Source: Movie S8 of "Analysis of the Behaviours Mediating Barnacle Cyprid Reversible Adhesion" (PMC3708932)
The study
The authors use high-speed video microscopy to film living cypris larvae (cyprids) of the acorn barnacle Semibalanus balanoides as they explore surfaces. Cyprids walk on paired antennules; the third segment of each carries an adhesive disc covered in fine cuticular villi. The study asks how the disc attaches to and detaches from a surface under water.

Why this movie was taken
It is one of several recordings of contact between the antennular disc and a surface. A wild-caught cyprid is in filtered seawater in a chamber slide with clean, unmodified polystyrene surfaces. Unlabelled transmitted light, single panel, inverted microscope, 60x objective, captured at 500 frames per second; the playback rate and real duration of this clip are not stated. No scale bar or clock. The view appears to be a side profile, with a probable reflection below the surface line (our reading; not stated for this movie). No applied force is mentioned for this clip, so it is presumably unprovoked behaviour.

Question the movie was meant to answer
How does the antennular disc contact the surface, and how do that contact and the antennule's position change over time, if at all?

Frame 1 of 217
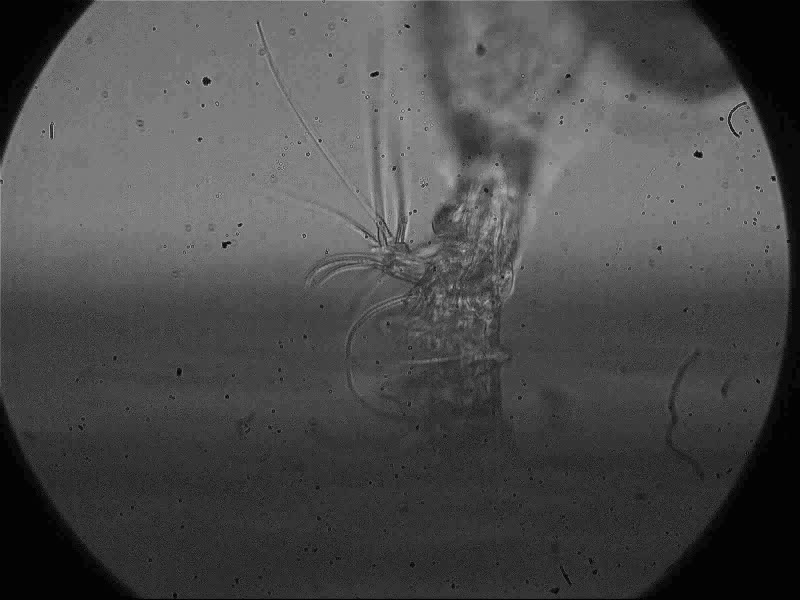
The antennule of a barnacle cyprid stands on polystyrene, apparently already in contact through the adhesive disc at its tip. This larva must find a permanent settlement site, so it walks on two such limbs, each of which must grip under water and then let go. The disc ends the third segment, and its cuticular villi can conform to a surface. Other work shows that walking cyprids leave proteinaceous footprints of temporary adhesive; its glands were long placed in the antennule's second segment, but in one stalked barnacle they lie in the mantle and send long necks down the limb (PMC5361150). Detachment is thought to depend on peeling the disc rather than pulling it off all at once.

Here the limb descends almost upright, with a dark convex edge, probably the body, beyond it on the side away from the fourth segment. Its end broadens against a thin bright line, probably the disc-surface interface, with its reflection below. The line stops short of the segment's outer corner beneath the fourth segment, so that rim may not be pressed flat. The small fourth segment projects sideways, carrying long setae held out into the water and shorter ones curving downward. Its setae are thought to be sensory, so the limb probably samples the water while it holds. A further long seta arches from near the disc to the surface.

One frame cannot show whether the disc is firmly bonded, still settling or about to release. The coming frames test whether its contact and the limb's posture change.

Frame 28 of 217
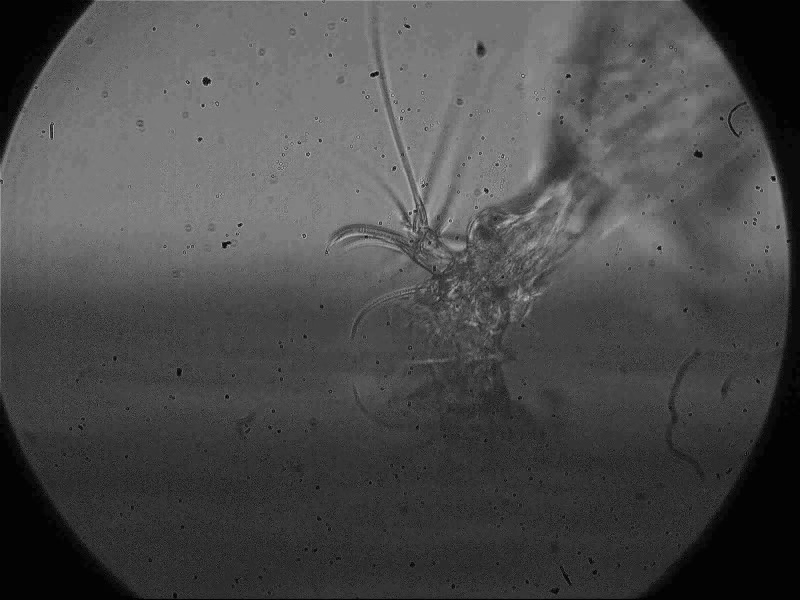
The anchored antennule now works as a pivot: the cyprid turns its body about the limb while the disc keeps its place on the polystyrene. The limb goes from nearly upright to leaning steeply away from the fourth-segment side, gradually at first and then fastest after about frame 20, and it bends just above the disc. Meanwhile the dark convex margin on the far side, probably carapace, first spreads downward, then swings out of view by about frame 25. From about frame 16 a broad, blurred, banded structure crosses the line of the upper limb from the fourth-segment side to the far side, and by frame 28 it has passed the limb. It may be the partner antennule, swung free of the surface, though it is too defocused to identify.

The contact line barely shifts, so the disc is holding against this turning load, which supports true attachment rather than mere resting. Flexion between the segments probably spares it much of the tilt. Whether this limb's muscles or the rest of the body drive the turn cannot be told here.

The fourth segment tips upward with the limb, and the long seta beside the disc now ends clear of its reflection, so its tip has probably left the surface. That could mean tension is building on this edge, as would precede peeling, but no gap opens along the contact line.

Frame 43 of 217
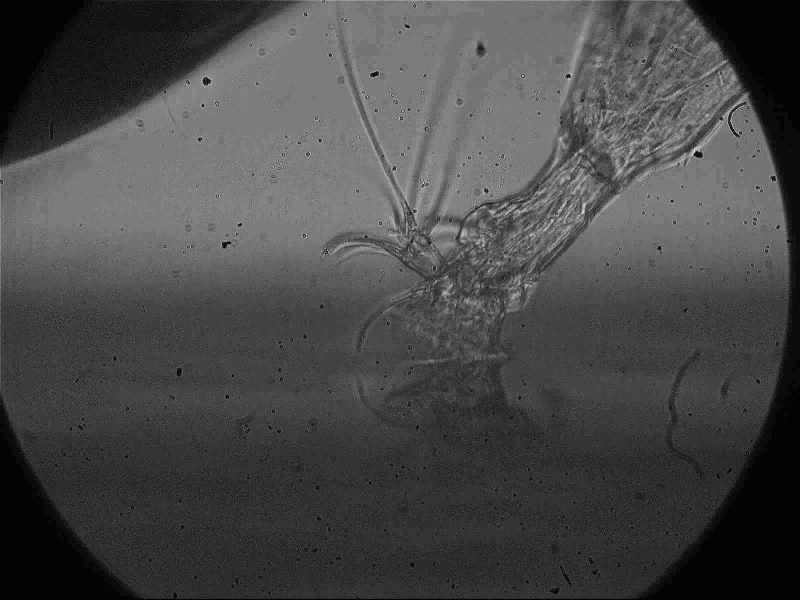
The cyprid brings the other side of its body round and down over the anchored disc, so the antennule now works as a jointed strut beneath a moving load. The blurred structure that crossed the limb leaves view on the far side by about frame 31. A large, dark, convex margin, probably the carapace, then enters above the fourth-segment side from about frame 34 and advances quickly after frame 38. The body has therefore gone from one side of the limb to the other, which suggests turning about the foot rather than walking past it. A fine hair at the margin's edge may be a carapace seta.

The limb itself holds its steep lean almost unchanged, so the turning is taken up higher in the limb or at its base. The upper limb turns into the focal plane, exposing a constricted joint and lengthwise strands inside. The sharper detail therefore reflects rotation out of the viewing plane, not new structure.

The disc stays put, and the bend just above it persists. The seta beside it dips back toward its reflection, which weakens my suggestion that this edge was being loaded for peeling.

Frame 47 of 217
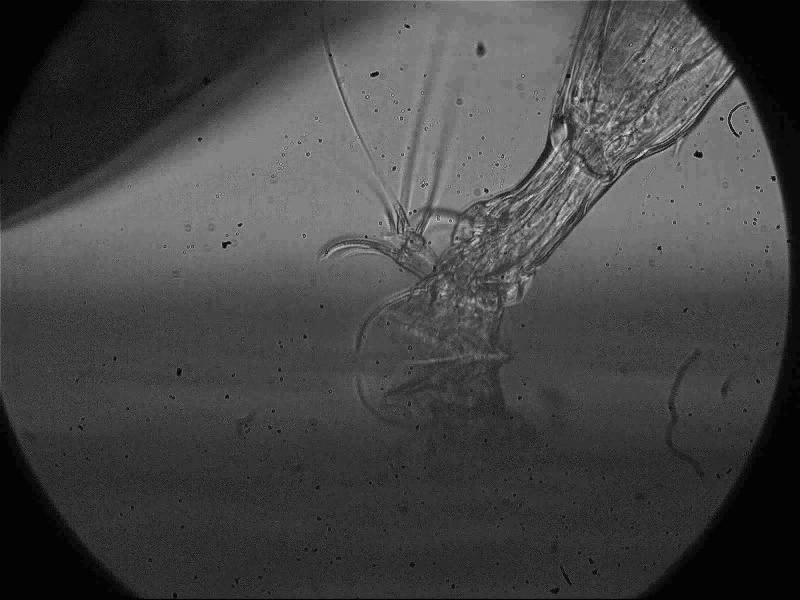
The cyprid keeps lowering its body beside the anchored antennule while the disc holds its place on the polystyrene. The probable carapace margin moves steadily toward the surface, and from about frame 45 a fainter second edge separates from it and widens. The body is probably rolling, bringing the other valve or a thinner, more translucent rim into profile, rather than only translating.

The limb responds with slight rotation more than bending: its lean hardly changes, but its wider upper segment and the narrow joint below it sharpen, so both are still turning into the focal plane. The lengthwise strands now read clearly across the segment below this joint. Muscle or tendon would look like this, but so could gland necks or ducts, which in one stalked barnacle run lengthwise through the first and second segments among muscle fibres (PMC5361150). They do not visibly shorten. The fourth segment and its long setae tip slightly toward the approaching body.

A slanting edge on the fourth-segment side of the disc is clearer, with its mirror image below. It may be the disc's margin coming into focus or an edge not pressed flat; with the contact line steady, it is not evidence of peeling.

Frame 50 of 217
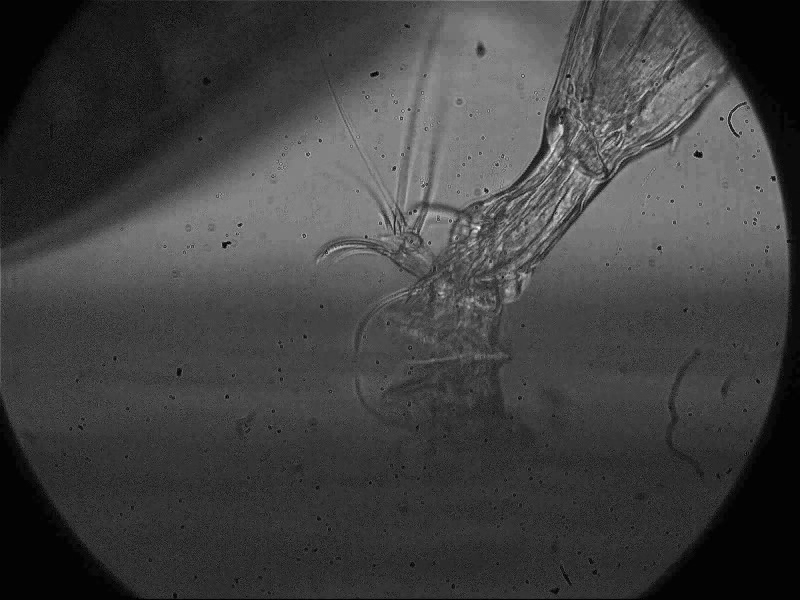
The cyprid continues to roll and lower its body beside the antennule, and the disc still holds while the limb above it adjusts. The probable carapace margin descends in every frame. Its paler outer band widens, most toward the limb, which supports rolling over simple translation, although defocus could exaggerate the width.

Above the narrow joint, the strands in the upper segment now look more like a fan converging on that joint, and the joint itself shifts slightly toward the fourth-segment side. Muscles or tendons that work the next segment would be expected to have this arrangement. Rotation alone could reveal it, so it does not show contraction.

The fourth segment's sharpest long seta fades toward its tip, while its curved setae separate slightly. The segment is probably turning with the limb, but an active sensory movement or water pushed by the body could also shift the setae. The contact line and the bend above the disc are essentially unchanged, so the disc shows no sign of peeling.

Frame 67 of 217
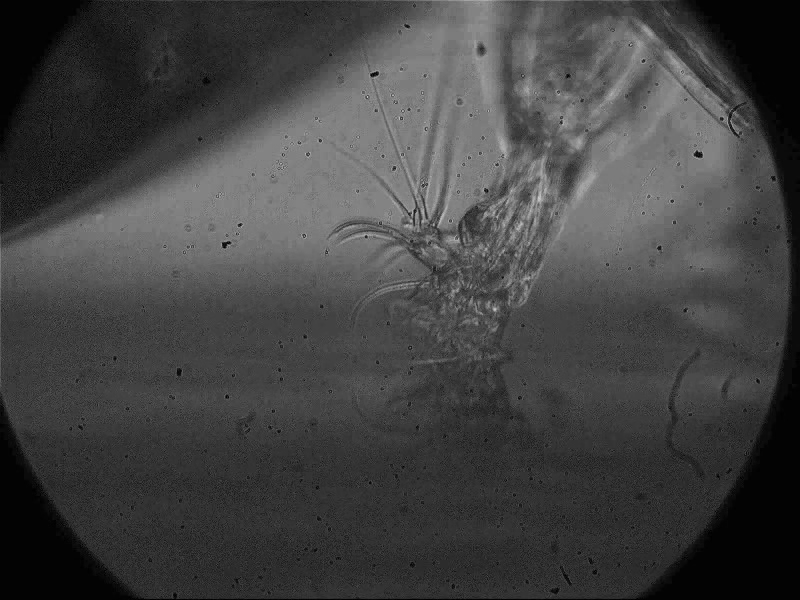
The cyprid reverses its body movement while the disc stays attached, so the antennule is now being turned about its anchor. The probable carapace margin and its paler rim sink until about frame 56, pause, then draw back from about frame 60, fastest in the last few frames. The lowering was therefore a passing swing or roll, not settling onto the substrate.

From about frame 59 the limb looks more upright and its upper joint blurs, while the fourth segment's long setae tip the other way, toward the limb. Simple straightening should carry both in the same direction, so the limb is probably twisting out of the viewing plane, foreshortening its lean.

Two other structures enter beyond the limb from about frame 61. A streaked edge high up is probably another part of the body or carapace. Below it, a blurred shape with pale bands resembles the one that left on this side around frame 30, so the same appendage, perhaps the partner antennule, is probably coming back as the body turns the other way.

The contact line keeps its place and nearly its length, so the joints above the disc probably absorb most of the twist. The seta beside the disc rises from its fading reflection, but no peeling gap is visible.

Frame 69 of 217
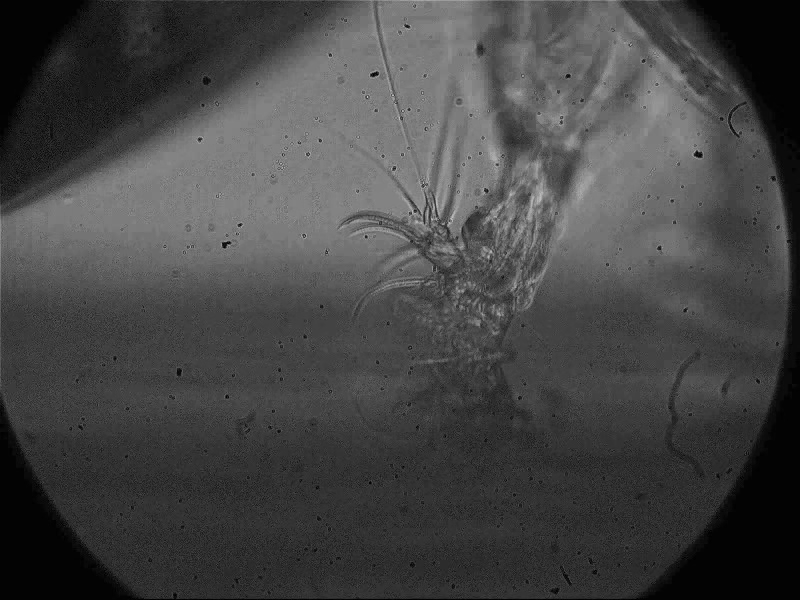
The cyprid keeps drawing its body away from the surface while the disc stays anchored, so the reversal continues as a turn about a fixed foot. The probable carapace margin retreats in both steps, and its paler rim narrows, as expected if the roll that widened it is being undone.

The fourth segment shifts toward the limb, narrowing the notch between them, while the limb itself becomes only slightly more upright. More of its longest seta comes into focus as the upper limb and the structure beyond it blur, so these parts are moving differently in depth. Twisting of the limb remains the simplest explanation, but the closing notch leaves room for some active flexion of the fourth segment, which other work describes as mobile and sensory.

The contact line keeps its place and length, and the lowest curved setae near the disc hardly move. Little of the turn therefore reaches the disc, and there is no visible peeling.

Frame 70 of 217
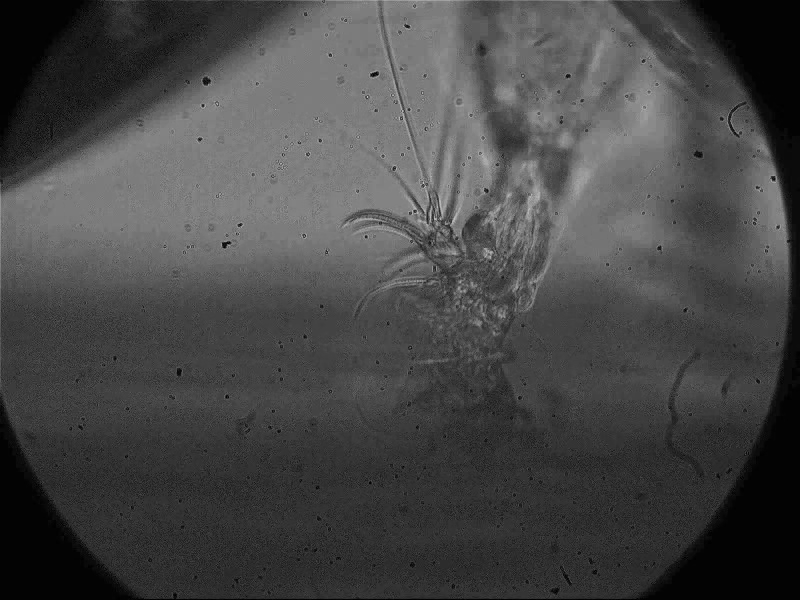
The cyprid continues to turn its body about the limb while the antennular disc holds. The probable carapace margin makes another clear retreat in this single step, and its paler rim no longer narrows obviously. On the far side the blurred, banded shape moves in toward the limb as the margin draws out, which fits one body turning over the foot better than a simple lift from the polystyrene.

The movement fades toward the foot. The upper limb and its blurred joint swing toward the fourth-segment side and bring the limb more upright, the fourth segment shifts only slightly toward the limb, and the lowest setae and contact line scarcely move. This gradient is what a chain of flexible joints above a fixed anchor would produce, with the joints taking up motion that would otherwise twist or pry the disc. The segment above the disc also shows a more distinct fold on the side away from the fourth segment, probably cuticle turning or slackening as the limb rotates. Whether limb muscles drive this or the body's swing imposes it remains unclear, and the disc shows no peeling.

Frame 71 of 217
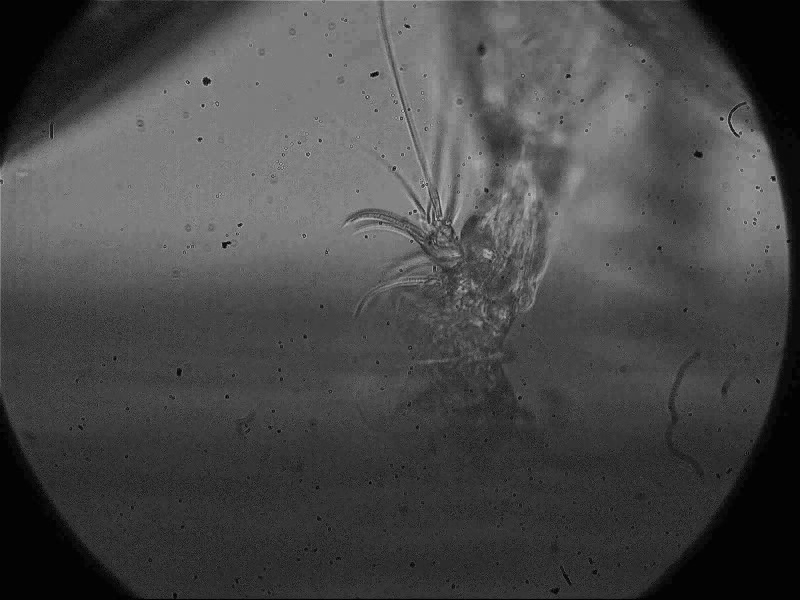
The cyprid is still turning its body over the anchored disc, with no sign that the swing is ending. The probable carapace margin makes another clear retreat in this one step, slightly larger than the last, while its paler rim stays present. Opposite, the blurred, banded shape beyond the limb sweeps further inward, so it too is being carried round. It remains separate from this limb, whose own upper segment is visible beside it.

Within the limb, the segment below the blurred joint turns a little further: its outline on the side away from the fourth segment draws inward, and its lengthwise strands look more upright and bunched. The notch beside the fourth segment closes slightly more, though that segment and its setae barely move. This favours the limb rotating behind a nearly stationary fourth segment, and weakens the case for active flexion of the fourth segment in this step.

The streaked edge above also blurs and shifts slightly, so it is moving in depth, perhaps with the body. The contact line is unchanged, with no visible peeling.

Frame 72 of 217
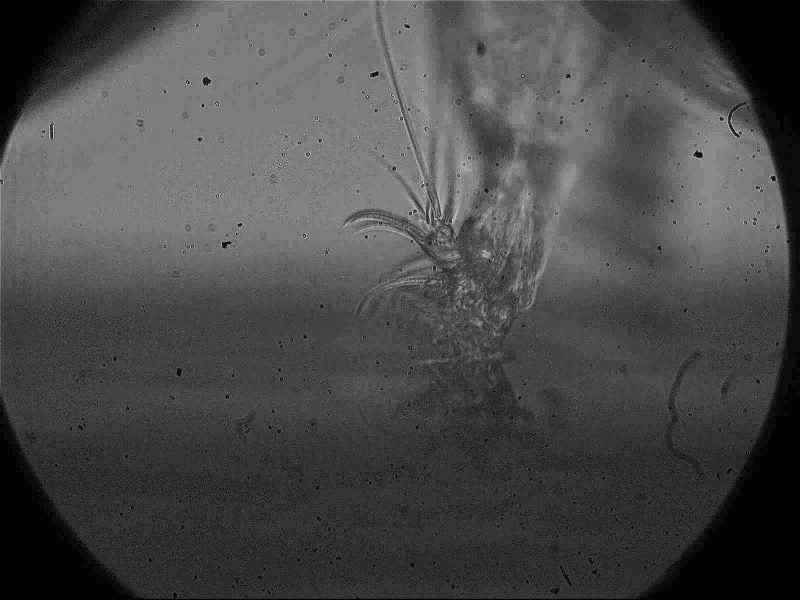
The cyprid keeps turning its body about the anchored disc, and both sides of the turn are now plain in one step. The probable carapace margin on the fourth-segment side again retreats clearly. On the opposite side the dark, faintly streaked edge moves inward and down, while the blurred, banded shape comes close to the limb, with open water reappearing behind it. One side leaving as the other closes in is what a body turning over a fixed limb would show. The streaked edge is probably another part of the carapace. The banded shape, perhaps the partner antennule, moves faster than the edge above it, as an appendage lying at a different depth or moving by itself would.

The blurred upper joint drifts slightly further toward the fourth-segment side, but the segment below it changes only slightly, and the fourth segment barely moves. The limb therefore still takes up the motion mainly above the foot. The contact line hardly changes, so the disc tolerates this turning with no visible peeling.

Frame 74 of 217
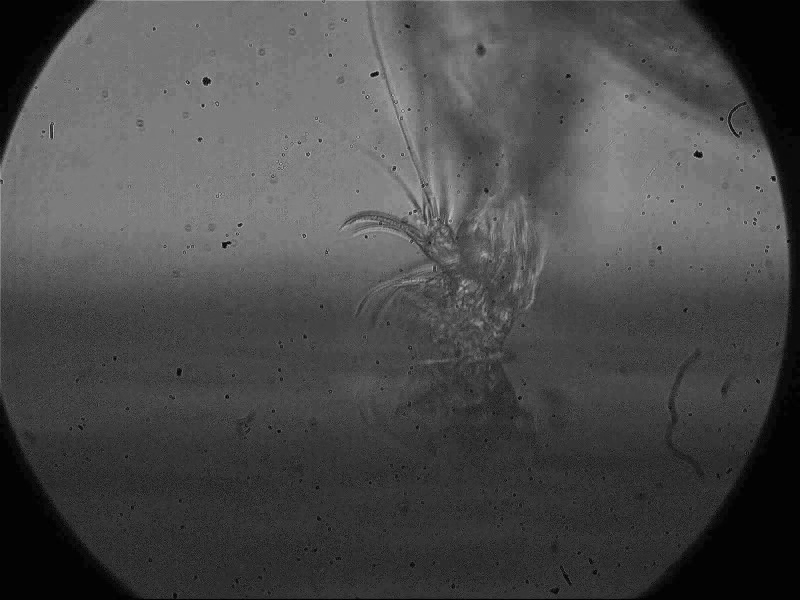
The cyprid keeps turning its body over the anchored antennule, and the swing now carries its far side toward the limb. The probable carapace margin on the fourth-segment side has shrunk to a trace by frame 73 and is gone by frame 74, while the streaked edge opposite moves inward and down in both steps. This supports the whole body turning over simple lifting.

The blurred, banded shape sweeps inward too, and by frame 74 its dark outline overlaps the upper limb, clearing the water beyond. It is therefore crossing the line of sight of this limb, the reverse of the crossing around frames 16-30. The partner antennule, swung free of the surface, would do this as the body turns, but the shape is too defocused to identify and may simply be carried along.

The segment below the blurred joint narrows and its strands bunch further, consistent with continued twisting. The fourth segment and its longest seta now tip slightly away from the limb, reversing their earlier drift, by passive turning or active flexion. The contact line hardly changes; its fourth-segment end has drawn in by only a few percent of its length during this swing, too little to call peeling.

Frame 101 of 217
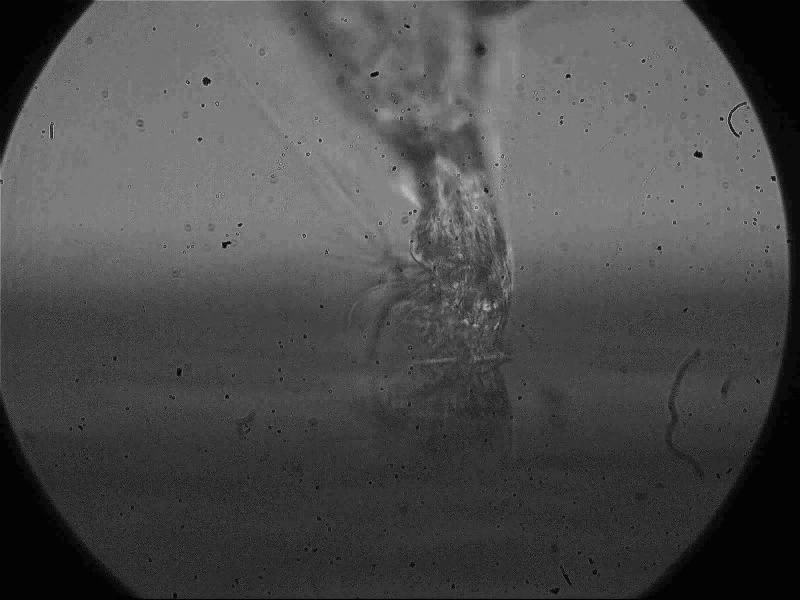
The cyprid swings its antennule over the disc in the opposite direction, and the disc still holds. The upper limb now leans toward the fourth-segment side, reversing its early tilt, while the contact line keeps its place and length. The grip therefore tolerates loading from different sides, with no visible peeling.

The blurred shape that overlapped the limb comes out on the fourth-segment side by about frames 77-79 and fades from view by about frame 83. It has crossed from one side of the limb to the other, so it is a separate body part, most likely the partner antennule or another appendage carried round as the body turns.

The upper joint sharpens by frame 79, then the limb leans steadily until about frame 97. The segment below the joint looks longer and more upright, its strands converging on the joint. Since the fourth segment blurs and its long setae tip outward, the limb is probably rotating about its length as well as tilting, carrying that segment out of focus. Active fourth-segment flexion may add to this. Nearby curved setae now hang more steeply toward the surface, but contact is not resolved.

The dark margin opposite bulges into view, then withdraws, probably as the body turns back.

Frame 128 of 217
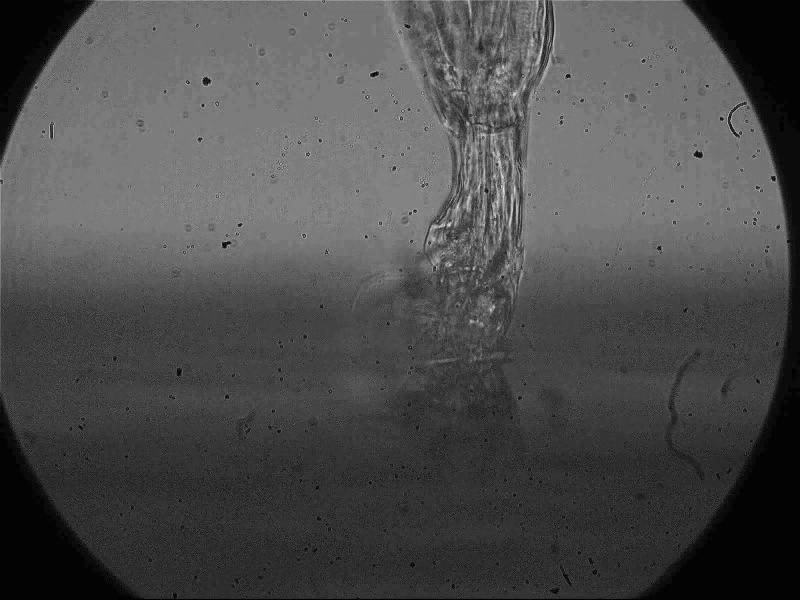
The cyprid brings its antennule back upright over the anchored disc. The limb stays almost still until about frame 115, then swings quickly until about frame 125 and slows. The upper segment loses its lean toward the fourth-segment side, and the narrow joint rises and shifts away from that side. The segment below lengthens in view and its bulge smooths into a slope, so the limb is probably extending as well as turning into the focal plane.

Lengthwise strands now run straight and nearly parallel down this segment, as expected of muscles or tendons serving the parts nearer the disc, or of ducts and gland necks leading to it. They may be pulled taut, but active shortening is not shown. Their earlier convergence on the joint was probably largely foreshortening.

The fourth segment blurs further and its long setae vanish from view, more likely by leaving the focal plane than by folding. The contact line keeps its place; its fourth-segment end draws in by a few percent of its length, but that end is faint and no gap opens, so the disc still appears to hold.

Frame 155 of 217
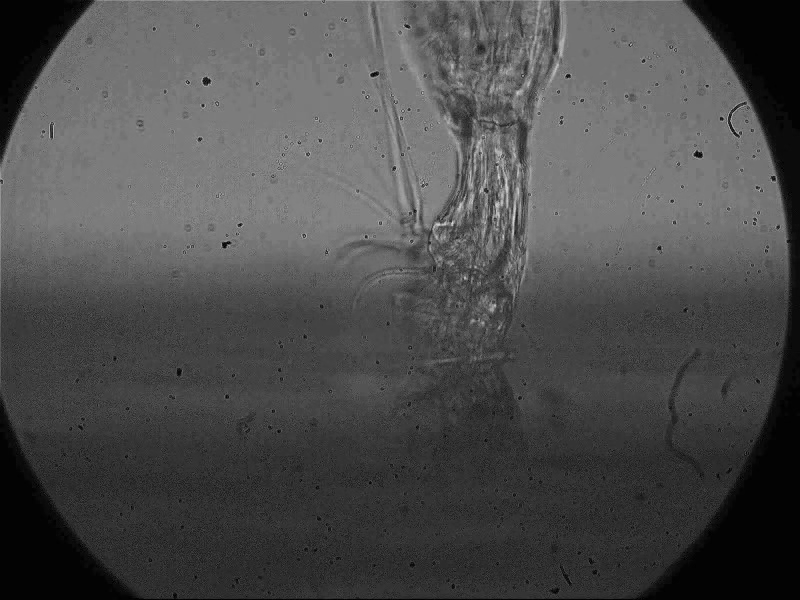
The cyprid now moves its fourth segment largely on its own while the rest of the antennule stays nearly still on the anchored disc. Little changes until about frame 140. Then the long setae reappear and sharpen, swinging up toward the limb from about 35 degrees off upright at frame 143 to about 10 degrees at frame 155, slowing toward the end. The curved setae below come into focus and spread, but the lowest one hardly moves.

The segment above the disc keeps its outline and straight strands through most of this swing, and the upper joint shifts only slightly, so limb rotation cannot easily explain it. This is the clearest evidence so far for active movement of the fourth segment, probably by muscles that serve it. In another barnacle the antennular setae include thin-walled ones, some on this segment, thought to sense waterborne cues (PMC6497305), so sweeping them would renew the water around them.

From about frame 152 the upper joint darkens and blurs as the upper limb turns in depth, perhaps starting another swing. The contact line is unchanged, so the larva can probably sample the water without loosening its grip.

